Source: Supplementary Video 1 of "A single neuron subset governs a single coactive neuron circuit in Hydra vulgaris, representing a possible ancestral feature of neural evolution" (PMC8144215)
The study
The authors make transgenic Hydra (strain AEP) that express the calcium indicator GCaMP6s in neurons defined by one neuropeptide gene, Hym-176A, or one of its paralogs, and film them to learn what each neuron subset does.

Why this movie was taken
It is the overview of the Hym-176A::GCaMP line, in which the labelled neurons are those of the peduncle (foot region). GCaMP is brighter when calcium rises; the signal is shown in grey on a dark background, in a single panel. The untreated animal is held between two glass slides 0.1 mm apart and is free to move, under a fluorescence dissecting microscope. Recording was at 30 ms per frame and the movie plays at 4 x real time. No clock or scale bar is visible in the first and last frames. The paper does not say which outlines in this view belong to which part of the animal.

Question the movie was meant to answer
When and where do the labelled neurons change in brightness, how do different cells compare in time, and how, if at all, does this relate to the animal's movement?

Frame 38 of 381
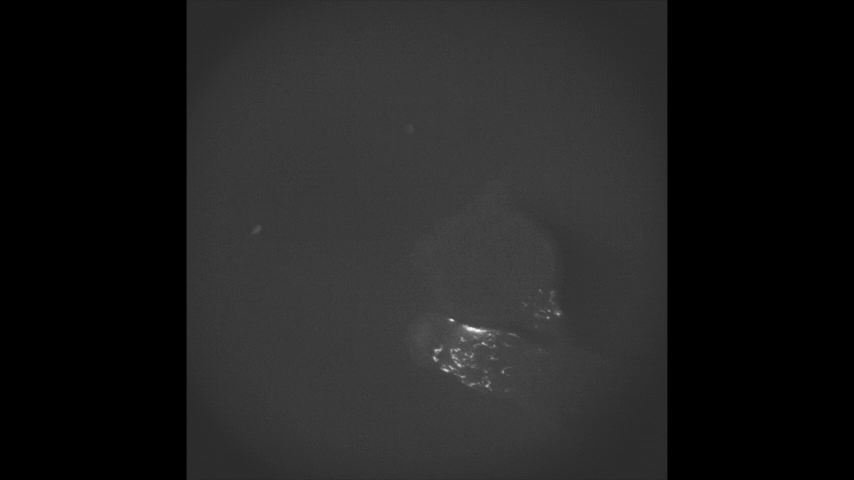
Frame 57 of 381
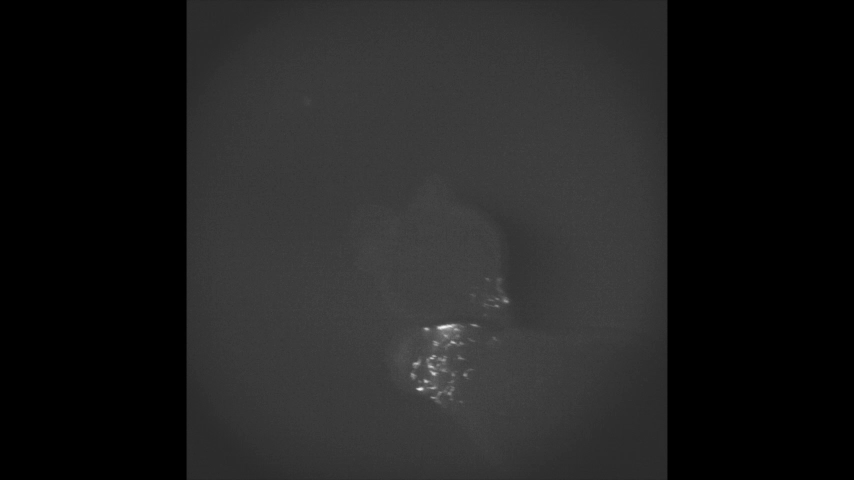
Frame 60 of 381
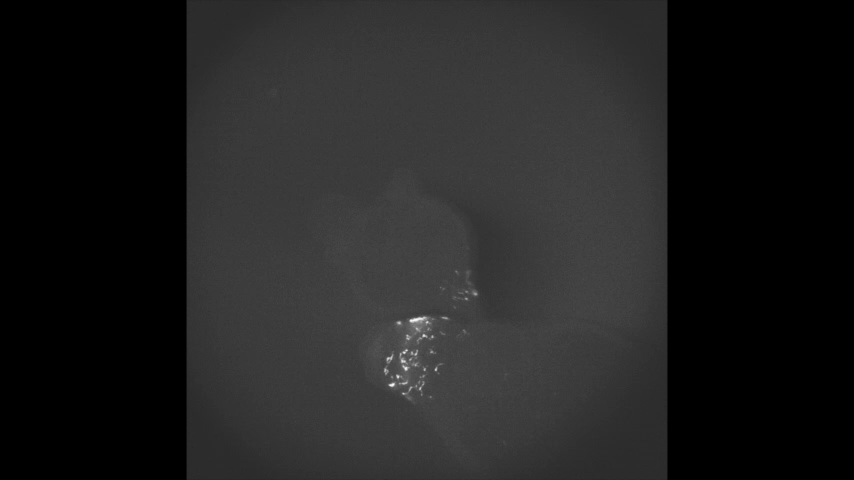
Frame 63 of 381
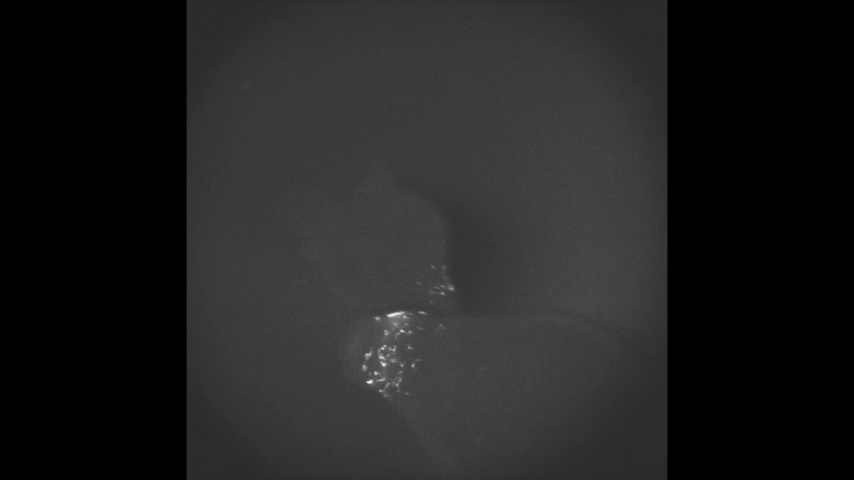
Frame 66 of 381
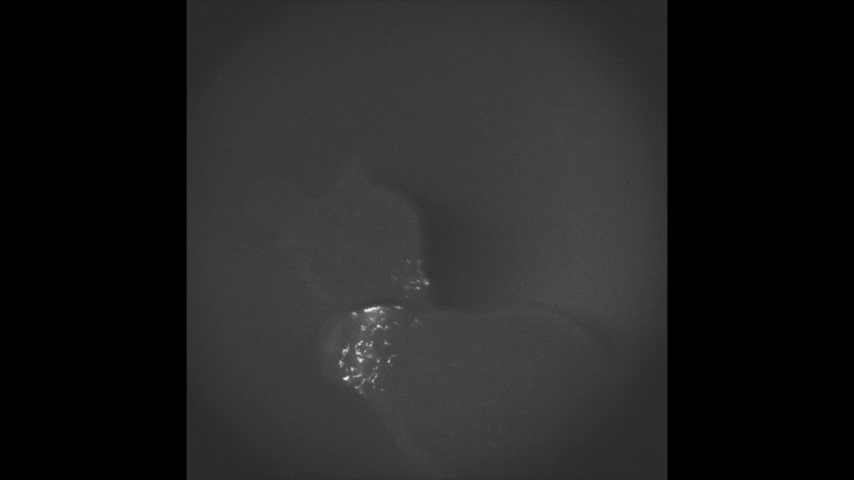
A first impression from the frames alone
One kind of neural pulse starts, holds and then brakes movement, depending on body length. Seen: early pulses (10, 38, 57) are followed by large steps of shortening, pulses near 93-127 by almost none, and pulses near 148-212 by pauses in re-lengthening. Relaxation of the stalk begins around frame 130 while pulses continue. Inference: pulses may work as a clock that renews tension, and posture depends on pulse rate against the muscle's decay of tension. Growing opposition from circular muscle or weaker coupling are alternatives.

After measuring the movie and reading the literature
Nerve pulses shorten, then only brake, Hydra's foot
In one filmed Hydra, each synchronous calcium pulse in the foot neurons is followed by strong stalk shortening at first and later only by a pause of about a second in its re-lengthening, yet at matched stalk lengths the outcome was opposite on the way down and on the way up in 4 of 4 pairs.

The tests this claim most needs, muscle imaging and pacing of the neurons, cannot be run on these films, and my attempt to repeat the length measurement in two other animals failed: two tracking runs in Videos 8 and 9 disagreed. What follows rests on one animal, seen in the main movie and, at full frame rate, in Video 6.

In that animal the foot stalk shortens in steps, stays short, then slowly re-lengthens while its neurons keep pulsing together. Length, from about 40 labelled cells, falls from 1.00 to 0.59 after the first pulse, to 0.43 after the second, reaches about 0.30, and recovers to 0.51. There are eleven parent pulses; the faint later rises come from the bud. The first reader saw this correctly.

The late pulses do act. The rate of length change became more negative after 10 of 10 pulses from frame 38 on, at four window sizes, and no other alignment of the pulses from 93 to 212 did better among 143 shifts. In Video 6 re-lengthening stopped at 4 of 4 pulses and resumed within two seconds. The bud's own pulses had almost no effect on the parent (6 of 6). Random subsets of cells were too noisy to add an error bar.

The interpretation is only partly right. In 4 of 4 pairs matched for stalk length, net change was downward early and upward late, although the upward movement is small over a fixed 1.9 s. Length therefore does not decide the outcome alone, though it does correlate with it. Pulse interval gives no clear answer: no correlation over all pulses, some over the last eight. Two simple tension models failed on the size of single kicks. The best account is an ordinary brief pull set against movement already in progress. That these neurons, rather than the body circuit firing in step with them, cause the pull is inferred, and the source of the recoil is untested.

The paper already holds the data. Fig 2A plots this episode with a plateau after each spike, and Fig 2G and 2J plot step, trough and recovery in two other lines. Fig 4C agrees with shrinking steps; Fig 4A does not, as the foot partly lengthens during later spikes, which the authors attribute to restraint. The text says spikes are followed by contraction but does not describe a brake or compare equal lengths. That comparison, in one animal, is all that remains new.

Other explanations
(1) Pulse-rate clock against fixed decay of tension (the reader's version), about 10% as stated. For: without the first two pulses, net change rises with interval (rho 0.72, p 0.04, n 8). Against: over all 10 intervals rho is 0.14 (p 0.71); intervals of 2.26 s give -0.05, -0.01 and +0.05; a fixed-gain leaky integrator fits the coarse length (rms 0.023) but predicts kicks of -0.14 to -0.25 per s where -0.215 shrinking to -0.02 and regrowing to -0.07 are seen; length-proportional gain also fails. I tried only these two simple models. (2) Length alone, under 5%: against it the 4 of 4 pairs; for it, net change does correlate with length (rho -0.66, p 0.04, n 10), which is confounded with pulse order. (3) The pull comes from the body-column circuit, which fires in step with the foot after the first spike (paper text, Figs 3-4), or from body movement: not separable here, about 15%. (4) Desensitisation or weaker coupling: may contribute; kick regrows late, so not sufficient alone. (5) Circular muscle opposing: no test possible. (6) Tracking, brightness or codec artefact, about 5%: against it Video 6, the bud and the authors' Fig 2A; for it the noisy subset test.

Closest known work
Nearest: PMC8144215, the source paper (opened): plots the same pulses and lengths in Fig 2; what it leaves is only the three-phase wording and the matched-length comparison. PMC8324302 (opened, keyword passages): peduncle calcium pulses matched to contractions, with body length measured; passages read do not analyse pulse effect by starting length or during relaxation. PMC7452734 (opened, keyword passages): contraction bursts within elongation cycles, with ecto- and endodermal muscle imaging under changed osmolarity; no per-pulse effect in passages read. PMC11452936 (opened, keyword passages): ec5 neurons belong to the contraction burst circuit; no per-pulse length analysis in passages read. Older electrical recordings of contraction pulse trains were not opened.

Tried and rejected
Rises at 247-351 as failed parent pulses: they are bud pulses. Two simple tension models: both fail on kick sizes. My tracking in Videos 8 and 9: the first run gave a plausible course but included an abrupt jump near pulse 172 in Video 8, and a second run with other settings disagreed and drifted to impossible values, so the brake counts and equal-length pairs I had drawn from those movies are withdrawn. Cell-cloud extent in those movies was too noisy. Random 60% cell subsets: too noisy to give an error bar.

